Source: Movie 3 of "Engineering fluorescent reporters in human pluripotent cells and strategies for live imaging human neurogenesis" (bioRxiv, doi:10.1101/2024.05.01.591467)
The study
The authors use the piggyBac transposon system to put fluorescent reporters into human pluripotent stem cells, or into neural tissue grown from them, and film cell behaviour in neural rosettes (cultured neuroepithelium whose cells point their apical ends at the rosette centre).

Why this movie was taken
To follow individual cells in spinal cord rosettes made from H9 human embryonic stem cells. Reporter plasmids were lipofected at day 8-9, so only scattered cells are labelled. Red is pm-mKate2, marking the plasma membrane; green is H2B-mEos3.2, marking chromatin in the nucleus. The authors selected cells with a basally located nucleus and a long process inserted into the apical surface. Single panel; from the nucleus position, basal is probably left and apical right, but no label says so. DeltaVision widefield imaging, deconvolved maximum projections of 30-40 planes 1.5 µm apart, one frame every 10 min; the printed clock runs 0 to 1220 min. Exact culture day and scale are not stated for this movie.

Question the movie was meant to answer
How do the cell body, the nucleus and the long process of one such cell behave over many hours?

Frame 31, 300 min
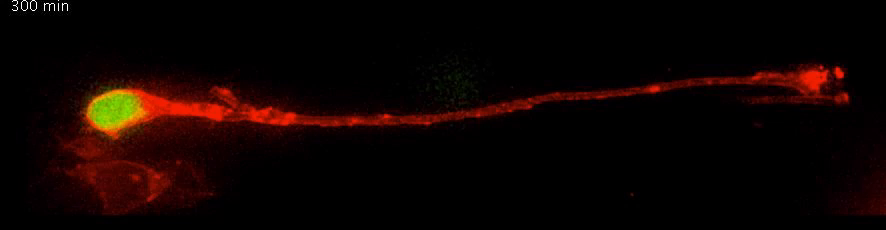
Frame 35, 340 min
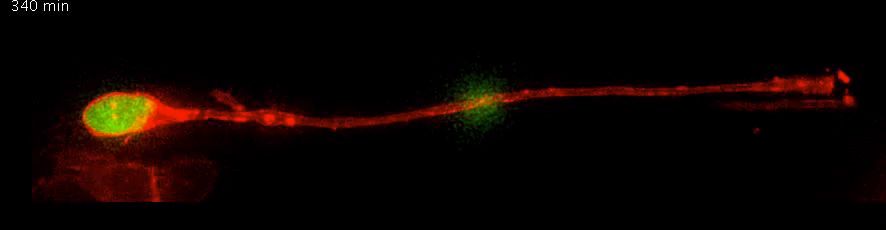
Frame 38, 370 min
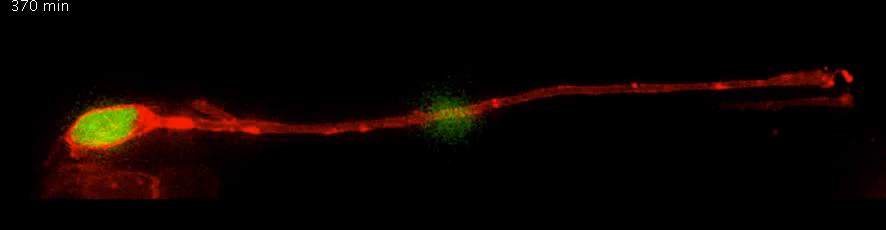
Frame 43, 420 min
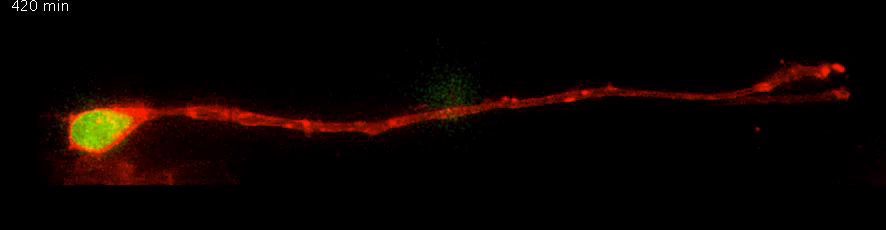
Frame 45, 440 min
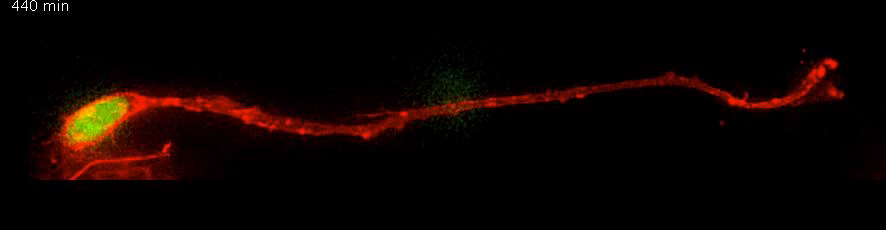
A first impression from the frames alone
Tip loss is uncoupled from process retraction for about 17 hours. Seen: after the cap separates, the process end stays near the apical surface to the last frame, and the soma-to-end distance first increases as the soma moves basally. Known: in chick cord abscission is followed by retraction of the process. Inference: human spinal rosette cells may have a separate, delayed retraction step. Side adhesions, contact with neighbouring endfeet or low tension could hold the end. Buckling of the process after separation argues against constant high tension.

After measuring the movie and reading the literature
Cell sheds its tip but does not withdraw
In one filmed human spinal cord rosette cell (1 of 1), the process end stayed beside the inner (apical) surface for about 12.5 hours after the cell shed a small membrane cap, whereas in chick the process is described as withdrawing after shedding; why it stays, and whether other cells do the same, is untested.

This rests on one cell. Tests that would explain it (more cells, junction and fate markers, a laser cut) cannot be run on these movies.

In chick, a newborn spinal cord neuron pinches off its apical tip, and this 'is followed by retraction' of the process, with cytoskeletal label rapidly lost from the withdrawing tip. Did this human cell do only the first half?

As far as the movie runs, yes. After cap loss the end is never more than 10 px (about 2 um) basal of its earlier position, in 0 of 74 frames measured against a neighbouring endfoot and 0 of 76 against the cap. Registration is therefore not the cause.

The duration needs correcting. At frame 18 the cap is a bright spot beside a broad end, and at frames 44-46 the two look continuous. Gap brightness falls from 0.40 to 0.12 between frames 47 and 48, clock 470 min, the frame where Figure 3H first shows it apart. From frame 77 it is 0.05 or less in 37 of 47 frames, while same-length windows along the process never fall below 0.26. So the hold is 12.5 h, or at least 7.7 h by the strict criterion. Two results cut against precision: the early gap is already deeper than typical process texture, so partial separation may be older, and defocus over longer stretches can be as dim as the gap at frames 48-76.

Supporting points change too. Soma-to-end distance rises 6% and then falls back. Buckling starts before the brightness drop and eases afterwards, so it does not show low tension after separation.

My reading is that cap loss did not free this cell. What holds it is inference: the end merges in projection with the neighbour's foot only after frame 100. Three accounts stay open: a neuron with delayed release, an attached cell that only shed membrane, or a stressed cell, since soma and nucleus round up late.

One cortical cell, in Movie 5 and Figure 4D, leaves the surface within about 40 min, in another tissue and with another marker. No second spinal cell is available.

The paper reports abscission in 'a subset of cells' without a count. Its figure ends 40 min after separation, and the Results I read do not mention the missing withdrawal. The nearest opened papers describe withdrawal over hours in chick and failed retraction in Robo mutants. What remains new is one human cell with no withdrawal for half a day. It is a lead, not a species difference.

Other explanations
(1) Not delamination: an attached cell shed apical membrane and kept or rebuilt its endfoot. For: end level with the neighbour's foot, foot-like tip. Against: authors describe it as delaminating; nucleus stays basal. About 0.27 (inside the 0.55). 
(2) Damaged or arrested cell that cannot retract. For: late rounding of soma and nucleus, soma off the process axis, about 20 h of imaging. Against: process and tip stay bright and mobile; no nuclear fragmentation seen; apical cells in Movie 2 still round up at about 1200-1220 min, which speaks only to general toxicity. About 0.27. 
(3) Cap and end still joined by a thread too thin to see. For: weak link to f73; widefield projections. Against: 37 of 47 late frames at or below 0.05. About 0.1. 
(4) Late breakage strands the distal piece. For: dim middle at f101-123. Against: the dim stretch is widened, as defocus gives, and the process is continuous at f80-98, 5 h or more after cap loss. About 0.08. 
(5) Registration artefact: not supported, since two internal landmarks agree.

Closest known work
Nearest opened: PMC7252506 (passages), chick: abscission 'is followed by retraction of the apical process', followed by hourly imaging, so withdrawal takes hours. Same: shed apical tip, retained process. Left as new: no basal movement at all for 7.7-12.5 h in one human cell. 
PMC5653239 (passages), chick/mouse: same particle; differs in rapid loss of label from the withdrawing tip. Taxol-treated cells constrict yet stay attached, a failure before abscission. 
PMC5945229 (passages): apical area shrinks before N-cadherin loss; separable steps, but before detachment. 
PMC7892903 (passages), review: Robo1/2 mutant intermediate progenitors fail to retract; apical particles are released in mouse, so both main readings have precedents in kind. 
PMC8995095 (passages): side contacts below the apical surface, withdrawn during delamination; an untested candidate. 
PMC7108746 (passages): stepwise delamination, no such hold found. 
PMC4066580 (Das and Storey 2014): not available.

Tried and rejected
Registration drift: rejected by foot and cap references (0 of 74, 0 of 76 frames). Separation at frame 18: not accepted as a clean start, though partial separation is not excluded. Buckling as evidence of low tension after separation: it begins before the f48 drop. Permanent breakage by f77: continuous at f80-98. Tip-foot bridge values after f110: discarded, foot mis-tracked. Claim of a human-chick difference: dropped, n is 1. Seven literature searches found no delayed or absent retraction after abscission; they cover open titles and abstracts only.

